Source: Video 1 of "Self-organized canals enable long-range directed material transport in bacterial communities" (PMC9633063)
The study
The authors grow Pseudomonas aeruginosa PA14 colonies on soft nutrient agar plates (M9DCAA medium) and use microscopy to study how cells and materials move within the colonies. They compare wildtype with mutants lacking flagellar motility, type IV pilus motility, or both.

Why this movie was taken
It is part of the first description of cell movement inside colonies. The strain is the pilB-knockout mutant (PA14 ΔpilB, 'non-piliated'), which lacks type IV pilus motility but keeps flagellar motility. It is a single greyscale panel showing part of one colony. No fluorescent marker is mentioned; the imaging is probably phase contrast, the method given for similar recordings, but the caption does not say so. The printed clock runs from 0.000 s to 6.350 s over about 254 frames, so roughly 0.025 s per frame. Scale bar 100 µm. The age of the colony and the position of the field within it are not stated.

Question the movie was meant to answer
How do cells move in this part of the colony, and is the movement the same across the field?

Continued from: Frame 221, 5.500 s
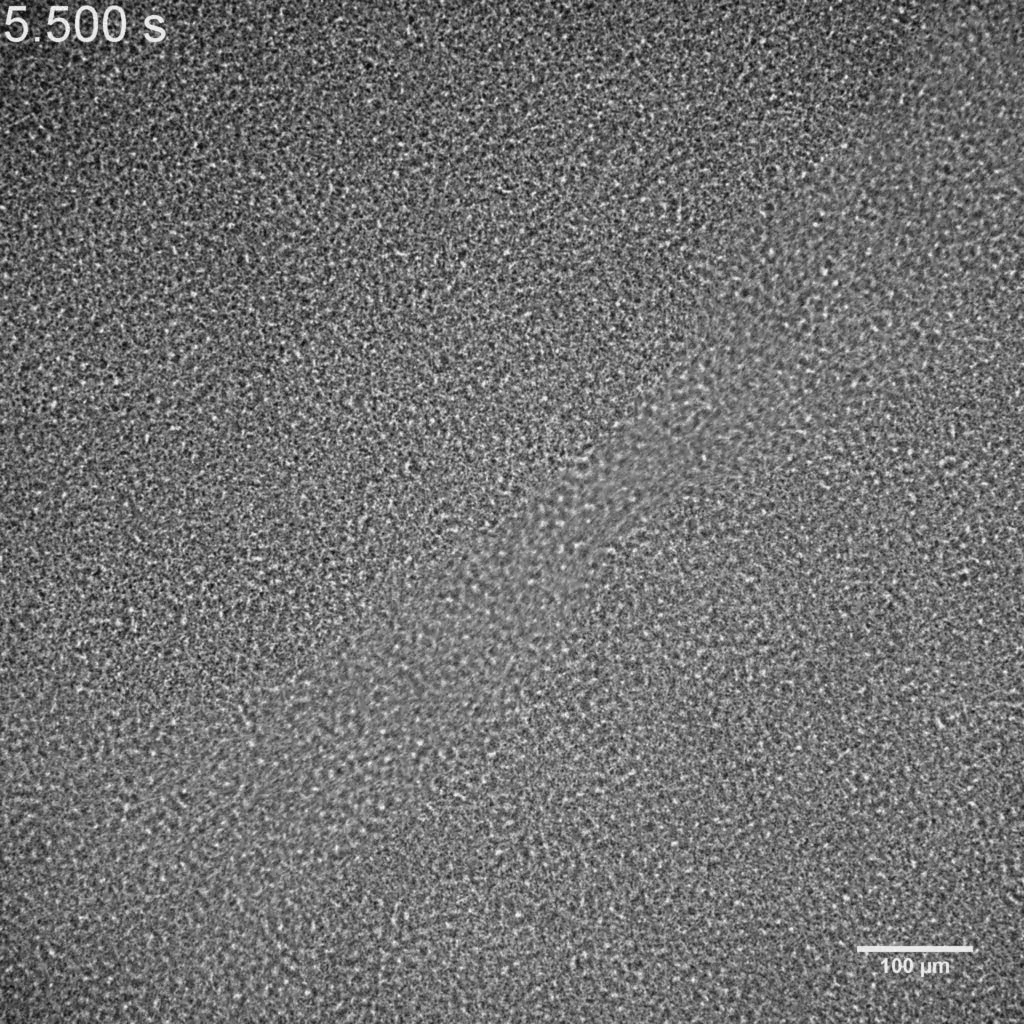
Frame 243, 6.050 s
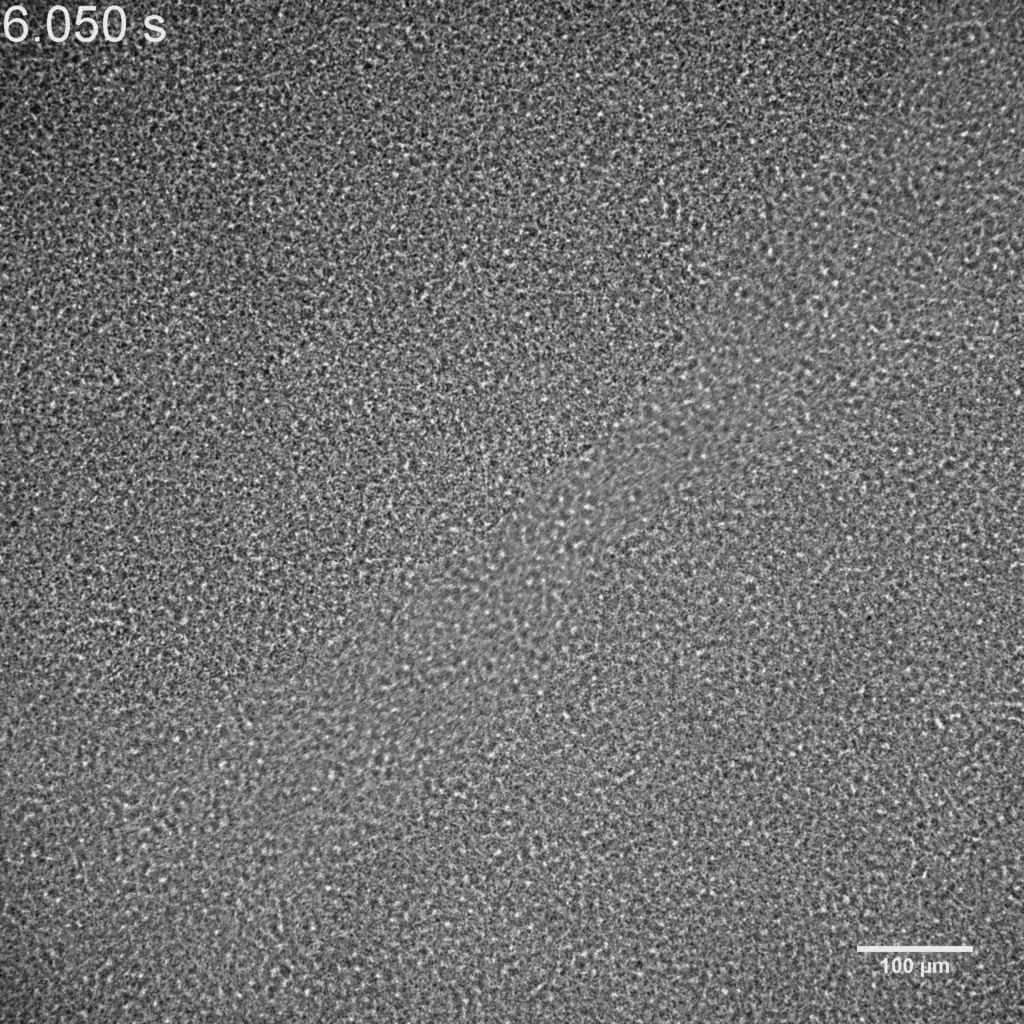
The stream keeps carrying cells along the same channel through 6.050 s. Cells inside it form a new pattern in each view, at about 300 µm/s where narrow and 200 µm/s where broad. Over six seconds the movement has been plainly non-uniform: a fast conduit between banks whose creep has fallen to about 1 µm/s or less. The conduit has also become narrower on its opposite side, by roughly 20 µm in the narrow stretch and 30–50 µm toward the broad end, without slowing in its centre.

Driving it may take little. If the moving layer is about 10 µm deep and watery (both guesses), a few hundred µm/s would need only a few pascals of pressure per millimetre, or a surface-tension gradient far smaller than rhamnolipids are known to produce. A gradient acting over a wider area could then mobilise only the looser, wetter strip, while crowded or adherent flanks resist. The settling edge suggests that the boundary between the two can shift. The driver remains unresolved.

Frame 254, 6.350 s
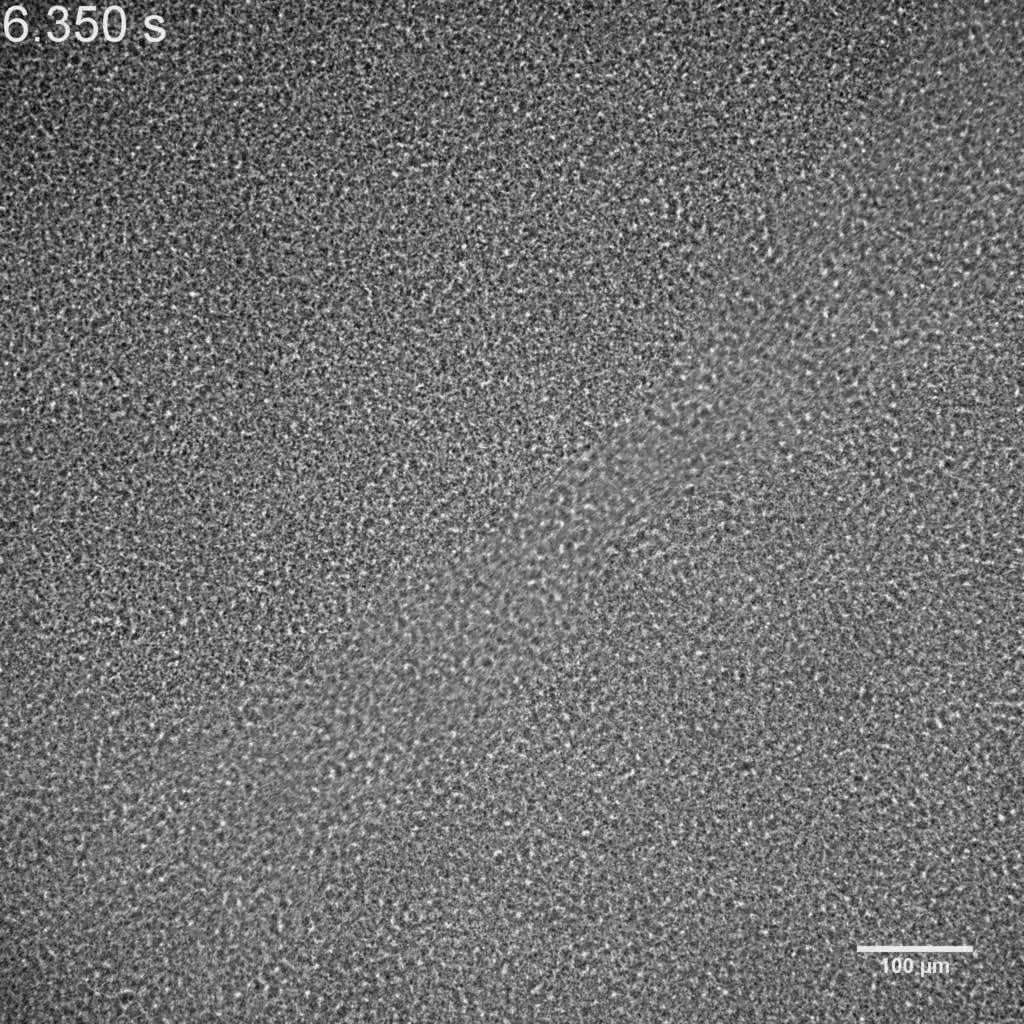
The colony is still sending cells along the same channel toward its broad end when the recording ends at 6.350 s. Cells in the stream form a new pattern in each view, streaked or spot-like without a trend. The sharper bank now creeps at about 0.5 µm/s and the opposite bank at about 1 µm/s, more than a hundredfold slower than the centre of the stream.

For the movie's question, movement is clearly non-uniform: cells ride a confined, directed current between slow, crowded neighbours, and most probably it is fluid that carries them. Because this mutant cannot extend pili, twitching is not needed for the stream. In the same study's companion recordings, colonies without flagella also carry such streams, and a surfactant-laden patch placed ahead of a colony stopped the flow and made the channel retract. That points to a surface-tension gradient as the likely drive, though nothing in this movie reports it. Six seconds cannot show how the channel formed or how long it lasts.

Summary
A dense *P. aeruginosa* ΔpilB colony carries cells along a confined stream between crowded neighbours that move far more slowly. At 0.000 s a diagonal band, roughly 100–150 µm wide at mid-field, already has a softer grain; by 0.300 s its cells are seen to stream through the narrow middle toward the end where the band bends and broadens. The stream keeps its course to 6.350 s. Its centre runs at about 300 µm/s in the narrow stretch and about 200 µm/s where it is wider, and downstream the cells fan apart. Speed falls off over about 30–50 µm at the sharper bank.

The margins are not constant. At first the banks creep mainly toward the stream, at about 5 µm/s beside the sharper border and 7–10 µm/s on the other side; by the end both have slowed to about 1 µm/s or less. From about 1.9 s the moving zone also draws in from the opposite side, by roughly 20 µm where narrow and 30–50 µm toward the broad end, while the centre keeps its speed.

The best explanation is fluid carrying cells, since swimming runs are nearer 60 µm/s (PMC6759568) and the speeds and widths fit one current passing a constriction. The flow needs a continuous drive, perhaps a surface-tension or pressure gradient, and cells are replenished from upstream. The driver is not visible here.

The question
Answered for this field. Cells in the band share one heading and travel at 200–300 µm/s, while those beside it creep at a few µm/s or less. The 0.000–0.300 s comparison first shows this, and the 1.125, 2.650, 4.300 and 6.350 s frames show that the course persists. Pilus-driven twitching is not needed. Passive carriage is inferred, and this movie alone cannot exclude some help from flagella, but a companion recording shows such streams in a colony lacking both flagella and pili. In another, a counteracting surfactant patch stopped the flow, which favours surface tension as the drive.

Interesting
1. The two banks differ. The sharper bank keeps its edge and settles early; the opposite one creeps faster, changes its pattern faster and gains ground on the stream as it settles. It may be looser or wetter, or both banks may be relaxing after a disturbance at the start. I am confident of the difference, unsure of its cause. A longer recording, depth scans and matrix mutants could test it.

2. Stationary spots lie inside the stream as well as on the banks, and some cells in it move much more slowly than the fast ones. The flow is probably layered, with cells stuck on or dragging along the gel, but a fixed texture in the light path could explain the stationary spots. Confidence is moderate for slow layers and low for stuck cells; sparse fluorescent cells imaged at several depths would tell.

3. Cells in the stream alternate between streaked and spot-like patterns although its central speed stays nearly constant. Shear turning rods in and out of alignment, or cells changing depth and focus, is therefore likelier than pulses of flow. I am fairly sure of the steady speed, not of the cause. Shorter exposures with sparse labelled cells and passive beads would separate orientation from speed.

